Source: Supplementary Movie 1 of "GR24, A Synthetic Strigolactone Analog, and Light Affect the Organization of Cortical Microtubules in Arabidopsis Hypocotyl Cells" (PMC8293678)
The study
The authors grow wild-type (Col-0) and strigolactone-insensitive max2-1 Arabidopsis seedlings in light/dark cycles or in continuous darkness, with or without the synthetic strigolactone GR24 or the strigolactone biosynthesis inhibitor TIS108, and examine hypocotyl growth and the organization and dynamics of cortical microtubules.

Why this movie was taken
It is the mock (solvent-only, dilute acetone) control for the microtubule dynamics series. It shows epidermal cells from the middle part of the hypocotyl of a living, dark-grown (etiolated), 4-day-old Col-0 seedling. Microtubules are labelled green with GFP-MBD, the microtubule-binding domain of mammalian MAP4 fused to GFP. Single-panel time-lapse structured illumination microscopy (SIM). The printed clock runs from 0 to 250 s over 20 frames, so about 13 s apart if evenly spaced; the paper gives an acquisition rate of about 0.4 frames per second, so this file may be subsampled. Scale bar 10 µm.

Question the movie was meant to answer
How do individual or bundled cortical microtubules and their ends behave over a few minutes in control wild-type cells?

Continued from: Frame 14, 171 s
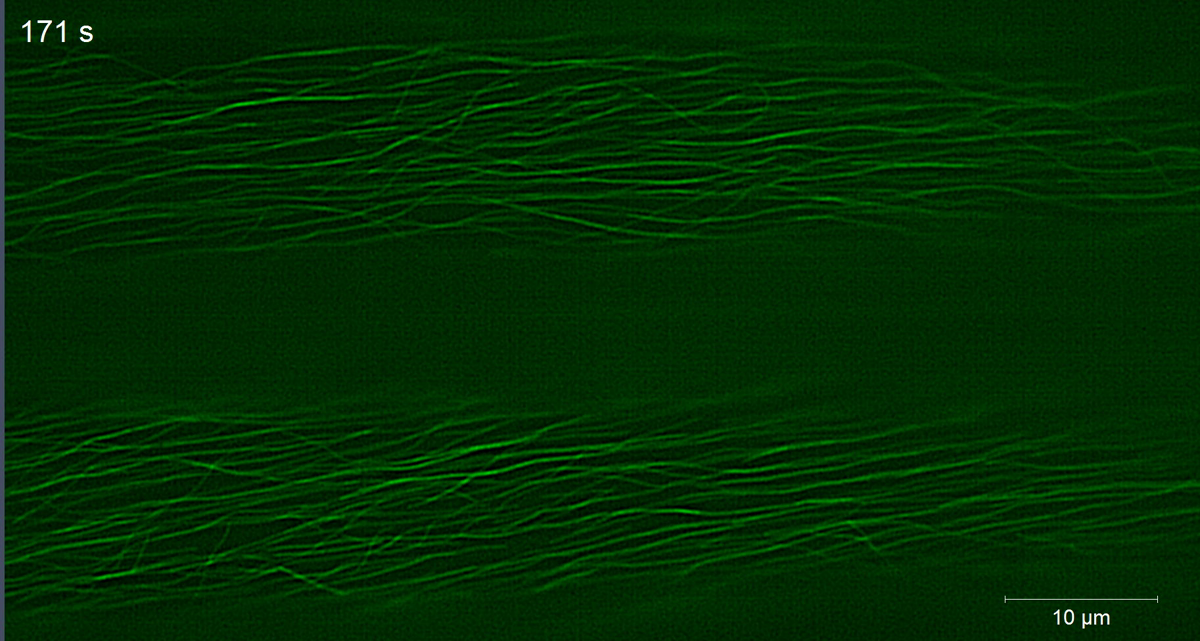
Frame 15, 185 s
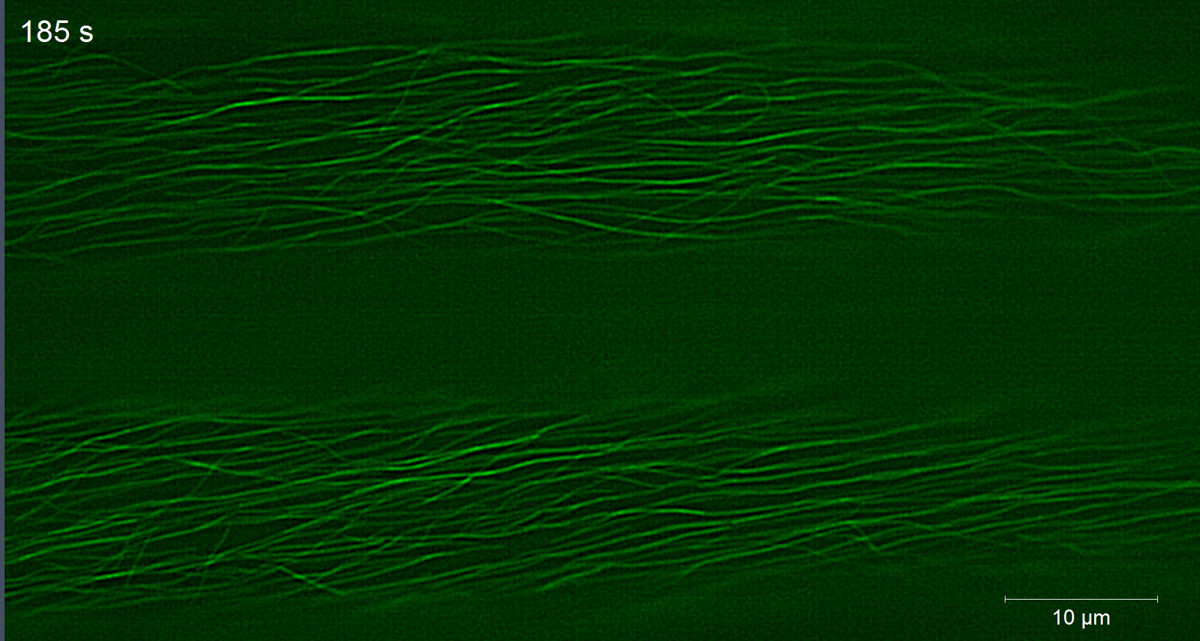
Growth and loss are occurring side by side at single microtubules, while the bundles around them stay put. In the lower cell, the last 1.5 µm of the arched microtubule has vanished beneath a strong bundle, although the oblique branch beside it and the bundle remain crisp. This completes the loss that began between 119 and 132 s; the remnant had held its length from 145 to 171 s, so the shrinkage paused before finishing. Only the timing is clear: catastrophe, a cut near the bend or tilting out of focus cannot be separated.

Near that cell's upper edge, another microtubule has extended its tip by about 1 µm, or 4 to 5 µm/min, consistent with plus-end growth. Its new portion bends to run more longitudinally, so this growth probably reinforces the array.

Below mid-cell in the upper cell, an oblique microtubule that was only faintly traceable at 171 s is now distinct over about 3 µm across its longitudinal neighbours. Neighbouring bundles have not brightened to match, so it has probably gained polymer, though its growing end is not clear enough to give a rate.

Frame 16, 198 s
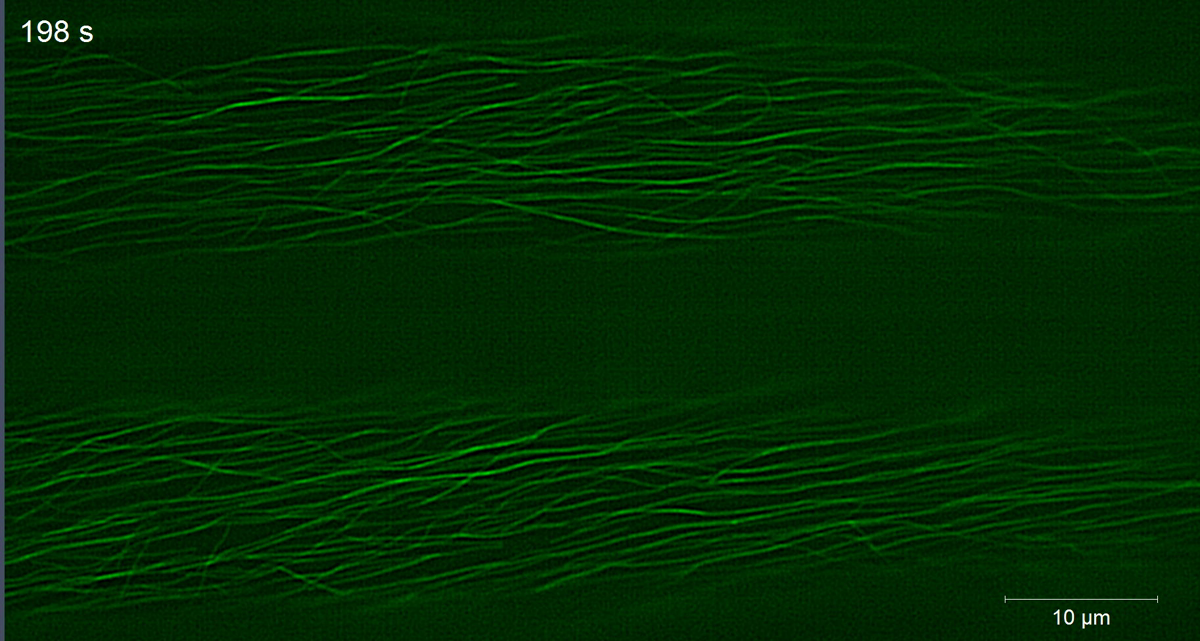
A microtubule end in the lower cell is probably shortening beside a bundle that stays intact. Just below the cell's middle, a longitudinal microtubule that ran close alongside its neighbour can now be followed about 2 µm less far, while the neighbour remains continuous and sharp. At roughly 9 µm/min, that suits depolymerisation after a plus-end catastrophe better than slow minus-end loss, although merging into the neighbour could look similar. If it is real loss, well-aligned polymers turn over too, and not only the stray oblique ones.

Nearby, a branch that faded out close to adjacent bundles now meets the lower of them through a short, steep, clear segment of about 0.5 to 1 µm. Tip growth could have closed that gap, but a small lateral shift or sharper contrast could also explain it.

The upper cell's curved thread and most bundles keep their paths, so the array's direction again outlasts changes at individual ends.

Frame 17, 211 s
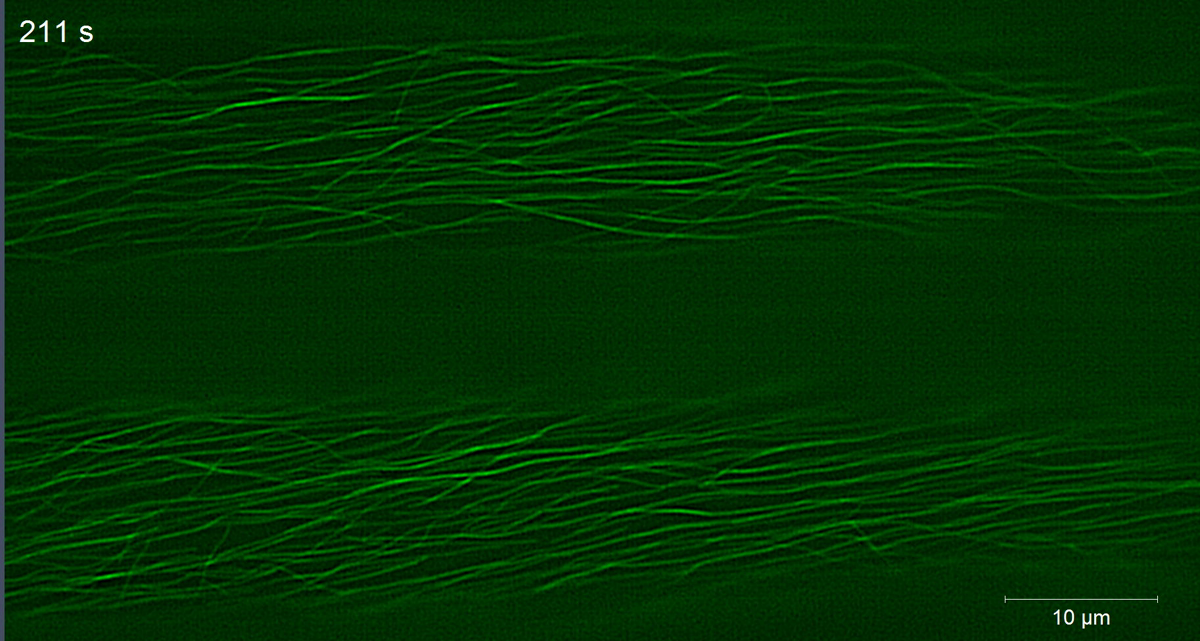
A microtubule near the upper cell's lower edge has shrunk back while others in the same array grow. The nearly longitudinal microtubule that grew from 66 s across the arched bundle's left limb has lost about 3 µm within this interval, back to near where its tip first appeared, and the bundles it crossed remain. That is roughly 13 µm/min, close to shrinkage speeds assumed for plus ends in Arabidopsis cortical arrays [PMC10095967]; it had held its length for more than a minute, so a long-lived crossing can still end abruptly.

In the lower half of the same cell, an oblique microtubule is stronger and can be followed farther across the array than at 198 s. Nearby bundles have not brightened to match, so it is probably gaining polymer, or a second microtubule has grown along it. The steep microtubule higher up has also regained about 1 µm of its tip.

The short, steep microtubule near the edge keeps its length and angle, and the strongly curved thread persists. In the lower cell, an oblique polymer near the bottom edge has weakened, possibly through loss from a small bundle. The longitudinal arrays keep their direction.

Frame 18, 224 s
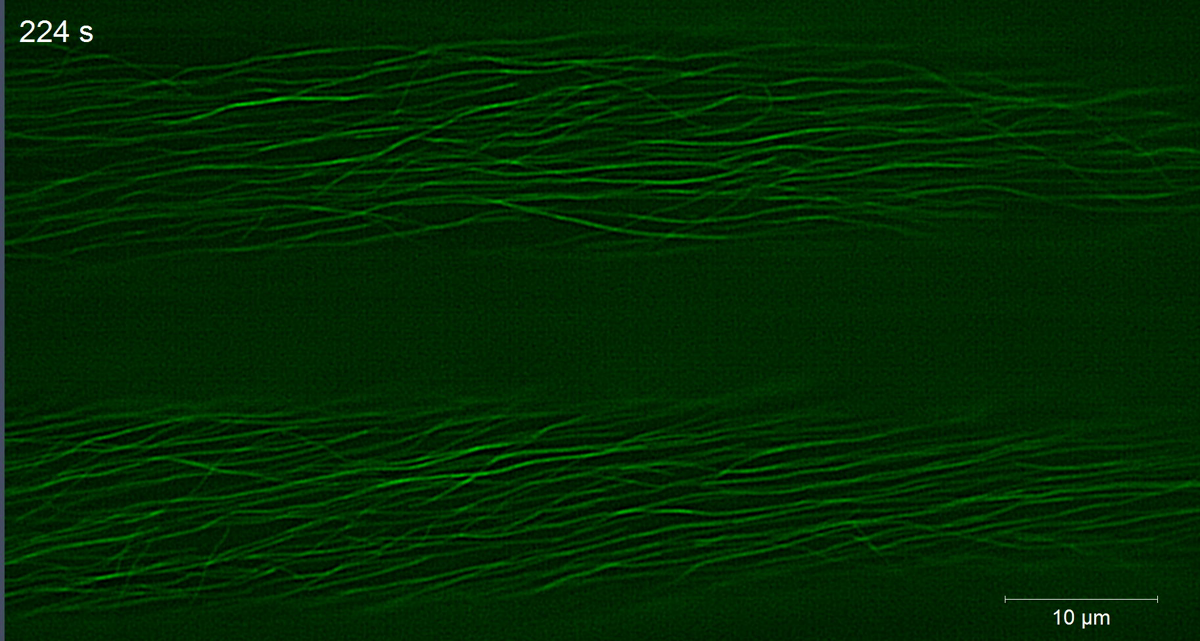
Microtubules in the lower cell are losing and adding polymer along branched bundles, so bundle membership also turns over. A previously continuous bright strand in that cell's upper half has faded to a faint trace over about 1.5 µm just before its oblique branch, while bright polymer remains on both sides. Severing near the branch, with the exposed ends then shrinking, would fit. In other plant cells, katanin frees daughter microtubules at such sites. However, no cut is resolved, and an overlapping polymer may simply have shrunk back from the branch's base.

Just below, beyond the junction of a neighbouring bundle, a bright stretch has advanced about 1.2 µm along a strand that was already there, at roughly 6 µm/min. The front is sharp and the strand behind it is more than half as bright again, so a plus end is probably growing along an existing microtubule and adding a member to the bundle. Farther along the cell, another longitudinal tip has also lengthened by about 1 µm.

The oblique polymer near the bottom edge that weakened by 211 s has almost gone. The arrays stay longitudinal.

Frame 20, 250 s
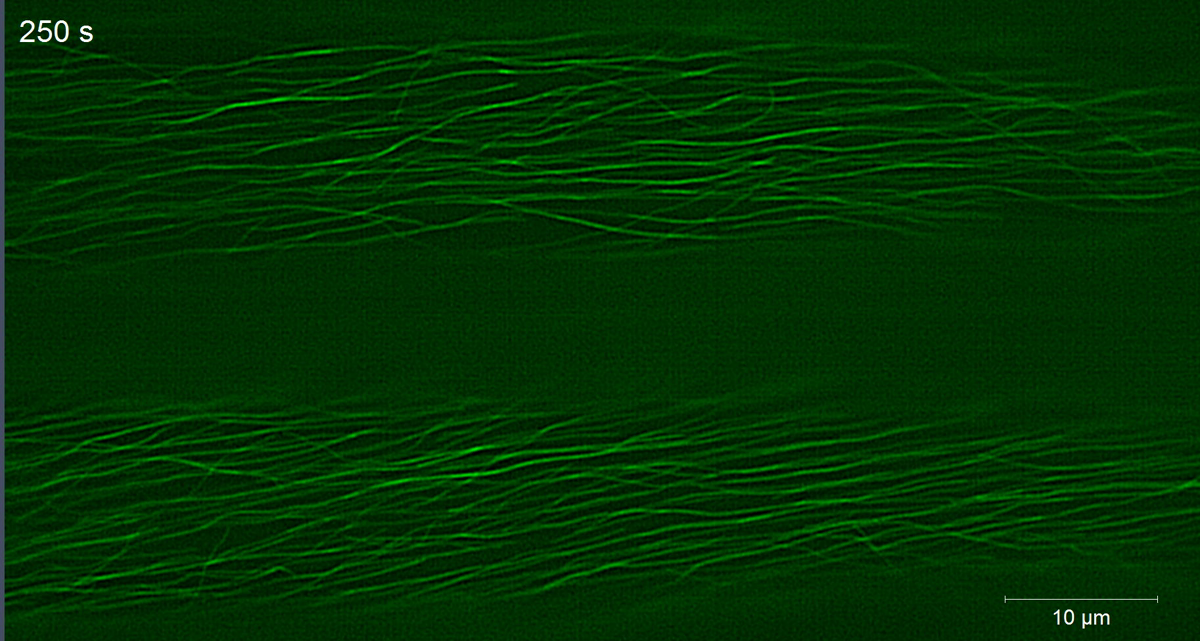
Microtubules in the lower cell continue to exchange polymer at branches and bundles without disturbing the array's direction. By 237 s, a fine oblique branch has lost its connection to a longitudinal strand over 2 to 2.5 µm, while the strand at its base persists and a more distal, bright strand remains. Severing at the branch is possible, but such rapid loss suits plus-end shrinkage better than slow minus-end loss; a small shift of the freed segment could also contribute. A second, brighter branch opens a gap of about 1 µm partway along, with polymer on both sides, as a cut would leave, though none is resolved.

Growth runs alongside. The bright front in the neighbouring bundle has moved a further 1.5 µm by 237 s, roughly 7 µm/min, so bundle thickening proceeds at plus-end speed. The strand that faded by 224 s stays faint, so that loss was not quickly refilled.

In the upper cell, the curved thread and most bundles persist, and the steep microtubule's tip draws back by 237 s and returns by 250 s. Over these 250 s, individual ends change within seconds to minutes, while both arrays remain longitudinal. MBD may slow that turnover, so this is a baseline for labelled cells.

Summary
Two etiolated hypocotyl cells keep dense, mostly longitudinal cortical microtubule arrays for 250 s while individual microtubules gain and lose polymer. In plant cells generally, the arrays lie against the plasma membrane and guide cellulose deposition. Plus-end growth and catastrophe, slow minus-end loss, severing and bundling renew them.

In the lower cell, a steep microtubule lengthened by 13 s and was gone by 66 s. An arched one grew about 2.5 µm by 53 s, lost about 4 µm by 132 s and had vanished by 185 s; its hooked neighbour disappeared between 79 and 119 s. A long oblique microtubule grew from about 53 s, met a bundle by 106 s and collapsed by 158 s. In the upper cell, a steep microtubule grew from about 53 to 145 s, collapsed by 158 s and then regrew and shrank in place. A near-edge one grew from 66 s and shrank by 211 s, and a new oblique one appeared at 119 s. From 198 to 250 s, branches and bundle members in the lower cell were lost or added. Changes were local and unsynchronised, whereas array direction was collective.

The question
The movie answers much of it. Individual ends grow, pause, shorten and sometimes regrow independently. The clearer gains imply about 4–7 µm/min, with a few faint ones near 9. Clear losses remove 3–5 µm within one interval (66, 132, 145, 211 s), about 13–22 µm/min, so shrinkage is faster than growth; the fastest may involve a cut or both ends. Crossing microtubules usually pass longitudinal neighbours without turning. Bundles mostly keep their paths, but gain members by growth along existing strands (224–237 s) and lose members or branches (132, 224, 237 s). The frames at 0 and 250 s show the retained longitudinal direction most clearly.

Polarity, catastrophe frequency and severing remain unresolved, because plus ends are unmarked, frames are about 13 s apart and contrast varies. Two MBD-labelled cells cannot give population rates or a treatment comparison.

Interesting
1. A steep microtubule crosses longitudinal bundles in the lower cell from 0 to 250 s, while a similar one in the same cell vanishes within one interval by 66 s. Some crossovers may escape katanin severing in already longitudinal, dark-grown arrays. Persistence is fairly sure, the cause unknown. Test: image labelled katanin with tubulin, before and after blue light, and compare a katanin mutant.

2. Sharply bent microtubules hold their curves until the hook and the arch depolymerise, while the upper cell's curved thread lasts throughout. Membrane attachment may hold bends without protecting ends. I am moderately sure of the fixed shapes, less of the attachment. Test: measure curve lifetimes with a plus-end marker such as EB1 and in mutants with altered attachment, for example in CLASP.

3. A new oblique microtubule starts beside the upper cell's curved thread at 119 s and grows away from it at about 30–40° to the array; another, near the end of the visible region, is faint from about 66 s and clear by 158 s. Branching nucleation gives 30–60° in other Arabidopsis cells [PMC4203123], so the first was probably nucleated on an existing polymer. Confidence is moderate for the first and low for the second, which may have come into focus. Test: image a labelled γ-tubulin complex protein with tubulin in faster z-stacks.

